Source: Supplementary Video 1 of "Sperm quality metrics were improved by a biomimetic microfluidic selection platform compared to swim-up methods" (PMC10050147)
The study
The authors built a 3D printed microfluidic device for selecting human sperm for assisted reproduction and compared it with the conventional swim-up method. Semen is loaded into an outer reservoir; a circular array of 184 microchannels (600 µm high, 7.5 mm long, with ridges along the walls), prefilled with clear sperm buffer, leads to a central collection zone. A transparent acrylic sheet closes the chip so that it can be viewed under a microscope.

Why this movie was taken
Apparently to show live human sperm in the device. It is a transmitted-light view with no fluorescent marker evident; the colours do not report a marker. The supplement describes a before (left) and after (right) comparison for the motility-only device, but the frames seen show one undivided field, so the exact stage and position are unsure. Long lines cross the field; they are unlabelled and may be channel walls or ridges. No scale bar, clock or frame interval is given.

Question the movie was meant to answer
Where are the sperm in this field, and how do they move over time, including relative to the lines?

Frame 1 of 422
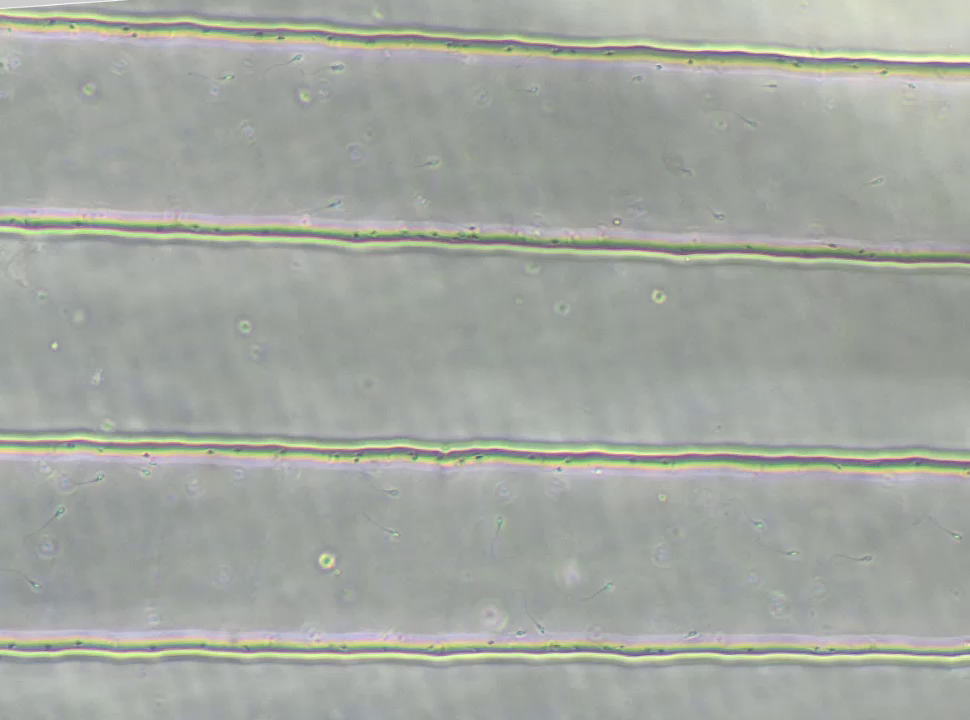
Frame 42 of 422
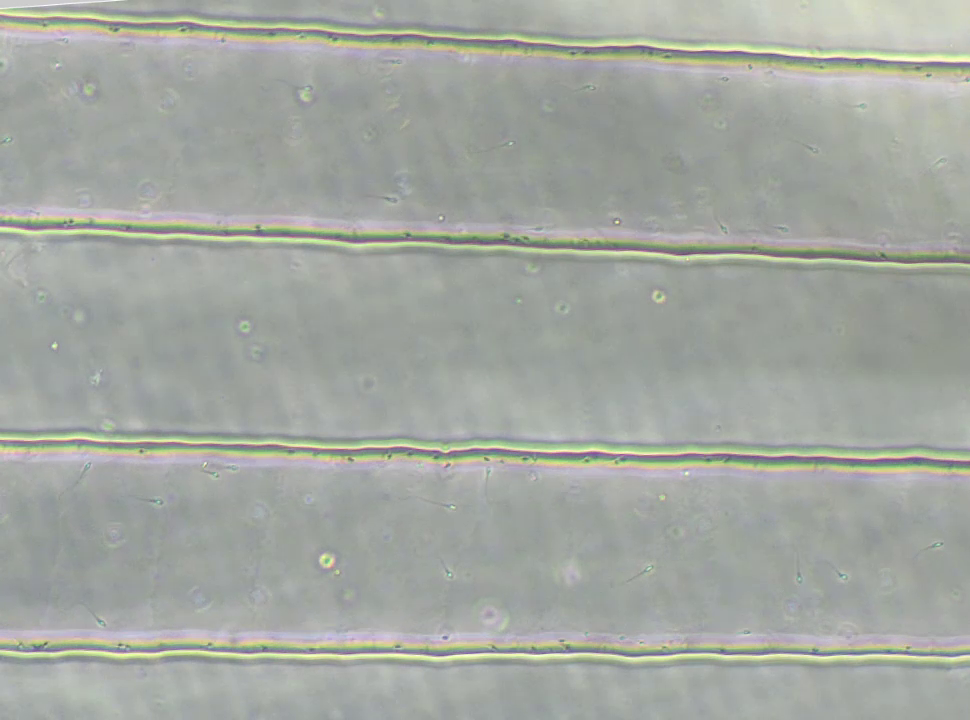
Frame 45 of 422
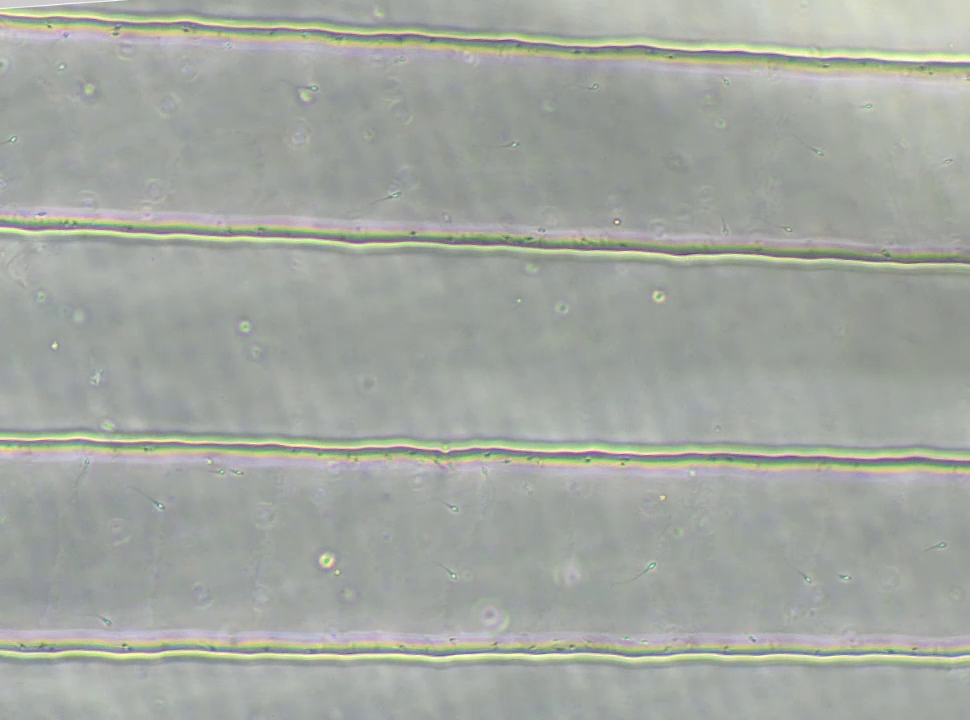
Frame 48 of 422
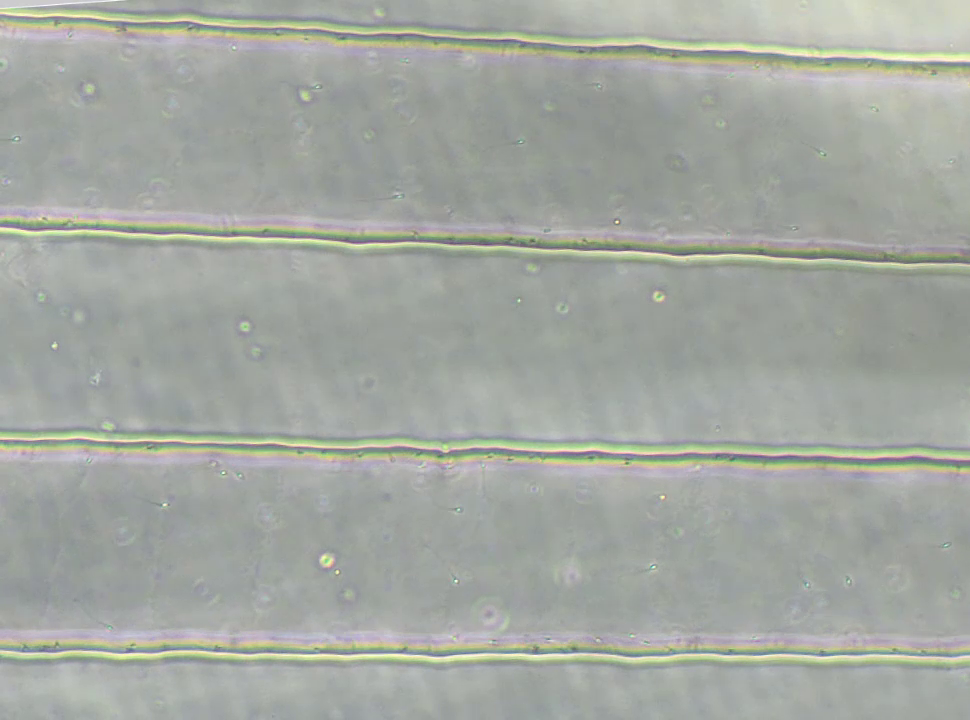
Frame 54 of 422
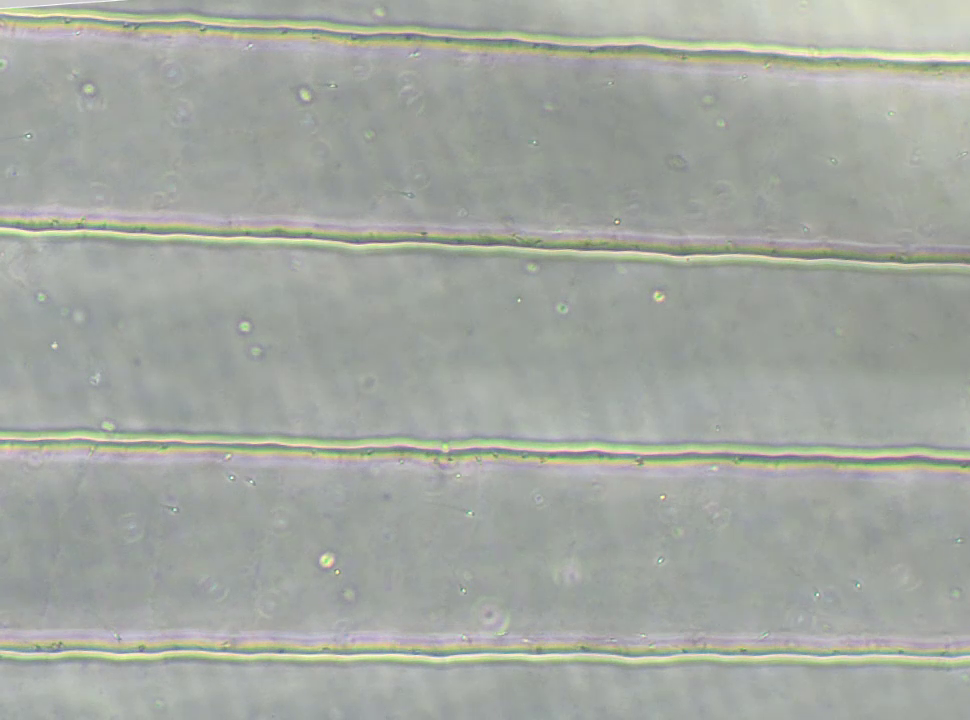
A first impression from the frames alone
Channel edges act as persistent, mostly one-way sperm tracks. The frames and notes show more than half of the followable heads in the thin edge zones. Most file the same way at nearly the pace of cells farther in, some for many sperm lengths. Cells just inside the edge often drift off, so holding seems strong only very close to the edge. Established work describes boundary-following and corner accumulation of sperm. What is notable here is how much of the traffic the edges carry in a 600 µm deep selection channel, since the device may in practice sample edge-followers.

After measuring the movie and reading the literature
Sperm file one way along channel edges
In one movie of a sperm-sorting chip, over half of the trackable sperm signal lies in a thin strip along the channel edges and nearly all of it moves one way at ordinary speed, which is the wall-following behaviour the chip was designed to use.

Human sperm that meet a surface tend to swim along it and can be held where surfaces join. Do the edges of this chip act as such tracks, and is that news?

First, what could not be tested. There is one movie, with no scale, clock, depth information or smooth-wall control, and no link to the cells finally collected. The statement that the device as a whole samples mainly edge-followers is therefore not shown.

The observation itself holds. The 422 frames contain 294 distinct images; I used the 244 after a background change. Kymographs along all four edges show dense lines running left to right, many across most of the field. Within 12 px of an edge lie 55-58% of track segments. By track, 236 of 241 edge tracks go right, at 1.93 px per image, against 97 of 105 mid-channel; rightward tracks away from the edge move at 2.03. The edge is thus only modestly more one-way than the middle. The solid band gave no detections and shuffled frames one track.

Residence was the reader's refutation test. With the same tracker and lane width, exits per 100 px were 0.2 at the edge, 1.3-1.4 in the next lane and 2.2-2.6 mid-channel. Because edge cells are already aligned, I repeated it on tracks starting within 10 degrees of the wall: 52 of 201 edge tracks left (0.18 per 100 px) against 29 of 37 interior tracks (1.36). Alignment explains part of the difference, and edge cells can leave on one side only, but holding remains. Cells just inside the strip leave more often toward the edge (80) than away (53), which only partly fits the reader's account.

The best explanation is ordinary boundary following. The direction is probably set by loading from one end, an inference because neither end is labelled. Leftward cells are about as fast as rightward ones, but they are few, so weak flow is not excluded. Projection of a 600 µm ridged wall may inflate the 8-12-fold density; cells pass each other inside the strip (20 of 253 near pairs), and corner cannot be told from wall.

The paper presents boundary following as its selection principle and draws it in Figs 1e and 4a; none of its five figures splits cells by position. Confocal work on bull sperm already measured corner, wall and bulk shares, and one-direction corner chains of human sperm are published. What is left is a device-specific exit rate from one clip: a sound measurement of a designed and known behaviour, scored low.

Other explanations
1. Projection of a tall wall inflating the edge density (contributes, about 50%). For: 600 µm depth and stacked ridges; 20 order swaps among 253 near pairs in the lane (15 of 203), so cells pass beside or above each other. Against as sole cause: it does not by itself hold cells to the line. It cannot be excluded as a cause of the 8-12-fold density and leaves corner versus wall open.
2. Alignment alone, with no holding (about 5%). For: heading-matching cuts the interior exit rate from 2.30 to 1.36. Against: edge still 0.18. The lane is one-sided at the edge, which could explain about twofold, not 7-fold.
3. Flow, or rheotaxis in weak flow (about 10%). Against carriage by flow: leftward tracks are about as fast (edge 2.14 v 1.93; interior 1.84 v 2.03), and heads lead tails in the frames viewed. Weak evidence: only 5 edge and 14 interior leftward tracks. Slow flow and rheotaxis are not excluded.
4. Optical doubling at the fringe (about 5% as the cause, may inflate counts). For: adjacent 4 px bands correlate 0.6-0.7. Against: correlation is mostly 0.2 or less for bands about 10 px apart and no second mirrored peak appears.
5. Cell-cell lane formation as in PMC7299960 (about 5%). Against: both edges run one way and side loads are close (835 v 876 segments).

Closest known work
PMC4876399 (opened, passages), nearest: bull sperm, head-on confocal. Corner-swimmers 82, 76 and 27% in 50, 100 and 400 µm square channels; 60 and 42% in 100 µm high channels 200 and 400 µm wide; over 200-fold corner concentration. Same effect with better depth resolution; differs in species, depth and smooth walls.
PMC7299960 (opened, passages): human sperm in 60 x 100 µm channels concentrate in corners and form chains moving one way; with sperm at both ends they form four lanes with a right-corner preference. Same corner traffic; here both edges run the same way and no side is preferred.
PMC10050147 (source, opened): same device, boundary following as design principle, not measured.
PMC13723625, PMC6237856: search listing only, not opened.
Left as new: only the lane exit rates for this ridged printed device.

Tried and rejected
A first tracker (286 detections per frame, 1030 fragmented tracks) was replaced by a stricter one with solid-band and shuffled-frame controls. Drift: none. Treating tracks as cells: rejected because of fragmentation and doubling. Micrometres or seconds: rejected, no scale or clock. Unmatched interior control: improved by heading matching, which roughly halved the interior exit rate. Corner versus wall: not decidable. Handed lanes: not found. "Cells just inside often drift off": only partly right, as 80 exits went to the edge and 53 away.

